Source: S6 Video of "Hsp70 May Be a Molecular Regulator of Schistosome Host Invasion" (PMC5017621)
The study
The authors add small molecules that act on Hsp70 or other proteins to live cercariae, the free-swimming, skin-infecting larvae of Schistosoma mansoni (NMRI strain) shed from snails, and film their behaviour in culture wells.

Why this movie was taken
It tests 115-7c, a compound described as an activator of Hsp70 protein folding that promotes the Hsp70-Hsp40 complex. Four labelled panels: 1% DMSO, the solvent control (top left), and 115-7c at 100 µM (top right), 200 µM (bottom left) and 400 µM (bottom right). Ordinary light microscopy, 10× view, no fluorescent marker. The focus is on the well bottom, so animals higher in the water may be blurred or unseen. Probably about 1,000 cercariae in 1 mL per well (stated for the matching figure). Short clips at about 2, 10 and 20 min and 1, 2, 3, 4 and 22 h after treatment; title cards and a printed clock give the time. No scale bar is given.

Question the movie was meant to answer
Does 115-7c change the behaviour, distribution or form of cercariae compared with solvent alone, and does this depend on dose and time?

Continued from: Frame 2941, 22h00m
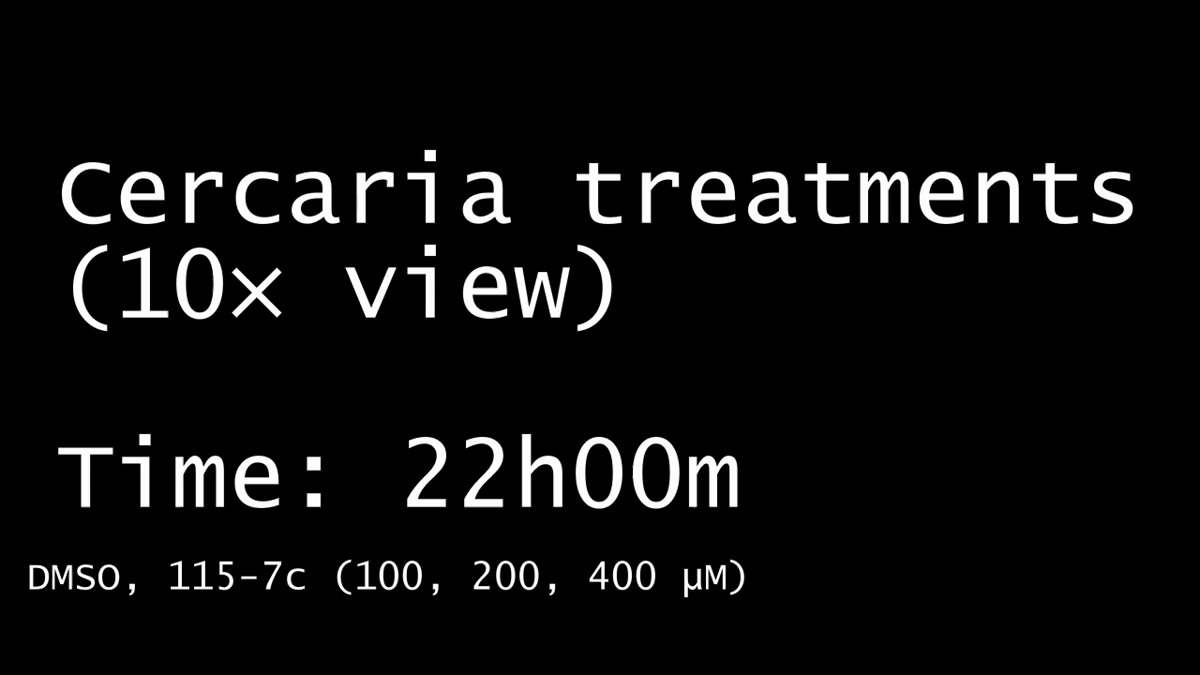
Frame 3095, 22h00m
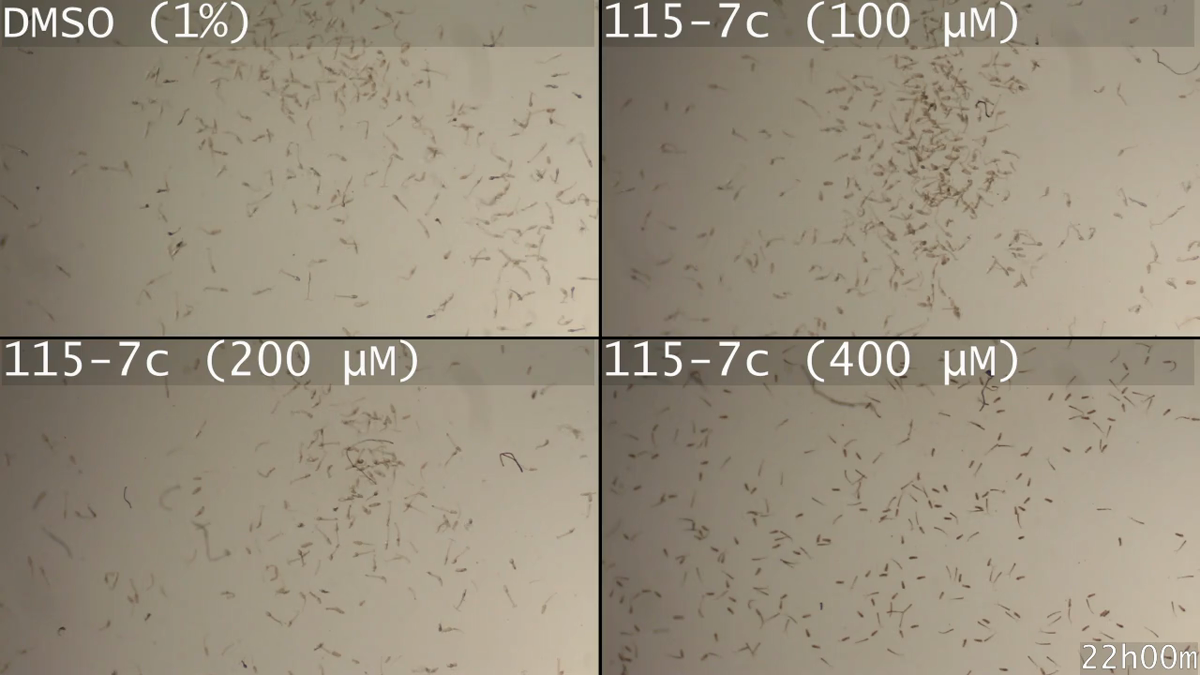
By 22 hours the body-tail junction has failed in most 400 µM larvae, so the effect of 115-7c now reaches body form. Compact, dark, oval bodies without tails lie across that well bottom among separate thin rods that are probably shed tails. Tilted intact larvae would not leave loose tails, so this confirms the tail loss that became probable by four hours, although the shedding itself was not filmed. The DMSO larvae mostly keep head and tail joined, so ageing alone does not explain it.

Settling has lost its value as a drug readout. DMSO larvae cover about a quarter more of the bottom than at four hours, continuing the slow rise seen since 20 minutes, perhaps because glycogen is running low. They also gather in loose patches, and 100 µM larvae form a dense group again. The 200 µM larvae are looser, and many remain joined. At 400 µM the packed core has dispersed, perhaps through disturbance of the well or movement of bodies during the unfilmed gap.

Transformation toward schistosomula would produce tailless bodies, but so would toxic breakdown; movement and surface or viability tests would be needed to separate them.

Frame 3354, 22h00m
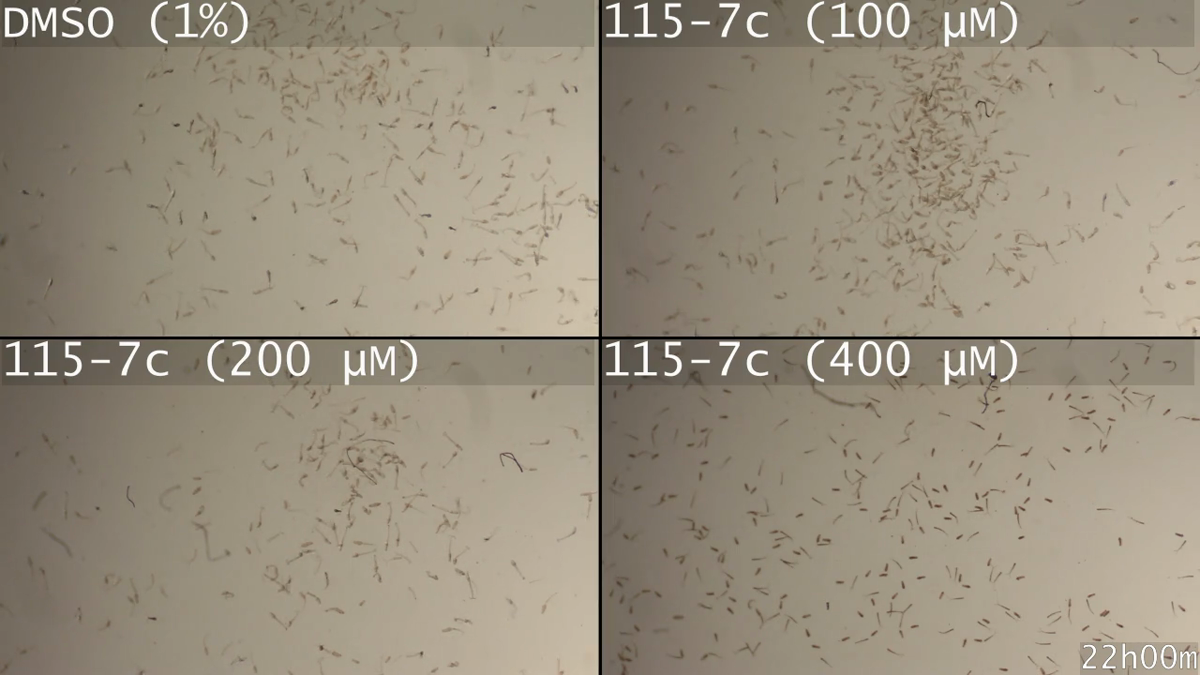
The contrast at 22 hours is now between larvae that still swim and bodies that stay put. DMSO cercariae pivot, tilt into short dark profiles and arrive or leave around resting neighbours, so their tail motor and some energy reserve survive. About four in ten traceable controls move through the clip, against nearly eight in ten at four hours, so glycogen may be running low but is not exhausted in all of them.

At 400 µM, virtually every tailless body and loose, thin rod keeps its place and orientation throughout. Crawling is therefore not what these bodies are doing now, so disturbance of the well, or movement earlier in the unfilmed gap, better explains the dispersed core. The detached tails no longer beat visibly. Immobility makes toxic breakdown more plausible, but young schistosomula can move slowly without travelling, so transformation is not excluded.

The 100 and 200 µM gatherings persist while their packing shifts, and joined larvae at 200 µM still turn. Only about two to three in ten move, fewer than in DMSO here, but most body-tail junctions hold. The movie supports a dose-dependent effect of 115-7c, but cannot show that Hsp70 mediates it.

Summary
A cercaria stays up in the water only while its tail muscle beats in bursts; between bursts it sinks. At 2 min the larvae in all wells were intact and scattered, though fewer moved as the dose rose. By 10 min they had gathered on the bottom in dose order with 115-7c, too fast for new protein synthesis to be a likely cause. From 10 min to 1 h the gathered larvae moved about as much as controls, so simple paralysis does not explain the early crowd. The 100 µM larvae formed a dense group at 20 min that was gone from view by 2 h, and the 200 µM crowd thinned by 3 h. The 400 µM crowd lasted through 4 h. From 2 h, movement fell with dose: at 4 h nearly eight in ten traceable DMSO larvae changed place, against about a third at 400 µM. Still, short, apparently tailless bodies rose above the other wells at 400 µM by 2 h and became common by 3 to 4 h. By 22 h most larvae there had become compact oval bodies among loose tails, all but motionless. DMSO larvae kept moving, though less than at 4 h, and mostly kept their tails. Their number on the bottom had risen slowly since 20 min, perhaps as glycogen ran low.

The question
115-7c changes distribution, movement and form, depending on dose and time. The movie answers this clearly for early gathering (10 and 20 min), and for tail loss and loss of movement at 400 µM (22 h against DMSO). It answers partly for earlier movement: the dose order is consistent from 2 to 4 h, but only larvae on the bottom are seen and the share of resting controls varied widely between clips. The lower doses gave a temporary effect, and slow settling of DMSO larvae makes late gathering a poor drug readout. There is one view per well here. In another movie of the same study, 400 µM 115-7c larvae again crowded by 20 min and were motionless at 24 h. The movie does not show whether the tailless bodies are alive or transformed, or whether Hsp70 is the target.

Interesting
1. Larvae gathered into a central crowd while still moving about as much as controls. Bursts may carry them less far, released gland contents may attract neighbours, or water movement may collect weak swimmers. I am sure of the crowding and the movement, unsure of the cause. Test: track larvae through the whole depth of the well, stain for gland emptying, and compare with heat-killed larvae.

2. Altered settling came first, then stillness and probable tail loss from about 2 h, then complete immobility. The compound may first alter swimming through muscle, nerve or energy supply, then either trigger transformation without skin or break the body-tail junction. I am confident of the order, less so of when tail loss began, and not of the mechanism. Test: film at high magnification from 1 to 22 h, then measure viability, water tolerance, glycocalyx loss and survival in schistosomulum culture.

3. Gathering faded at 100 and 200 µM but persisted at 400 µM, suggesting that larvae adapt to or clear lower doses. At 200 µM fixed strands show that the same area of bottom emptied; at 100 µM the group could have moved out of view. My confidence is moderate. Test: measure drug levels over time, redose, wash out, and try inactive analogues or Hsp70 inhibitors.

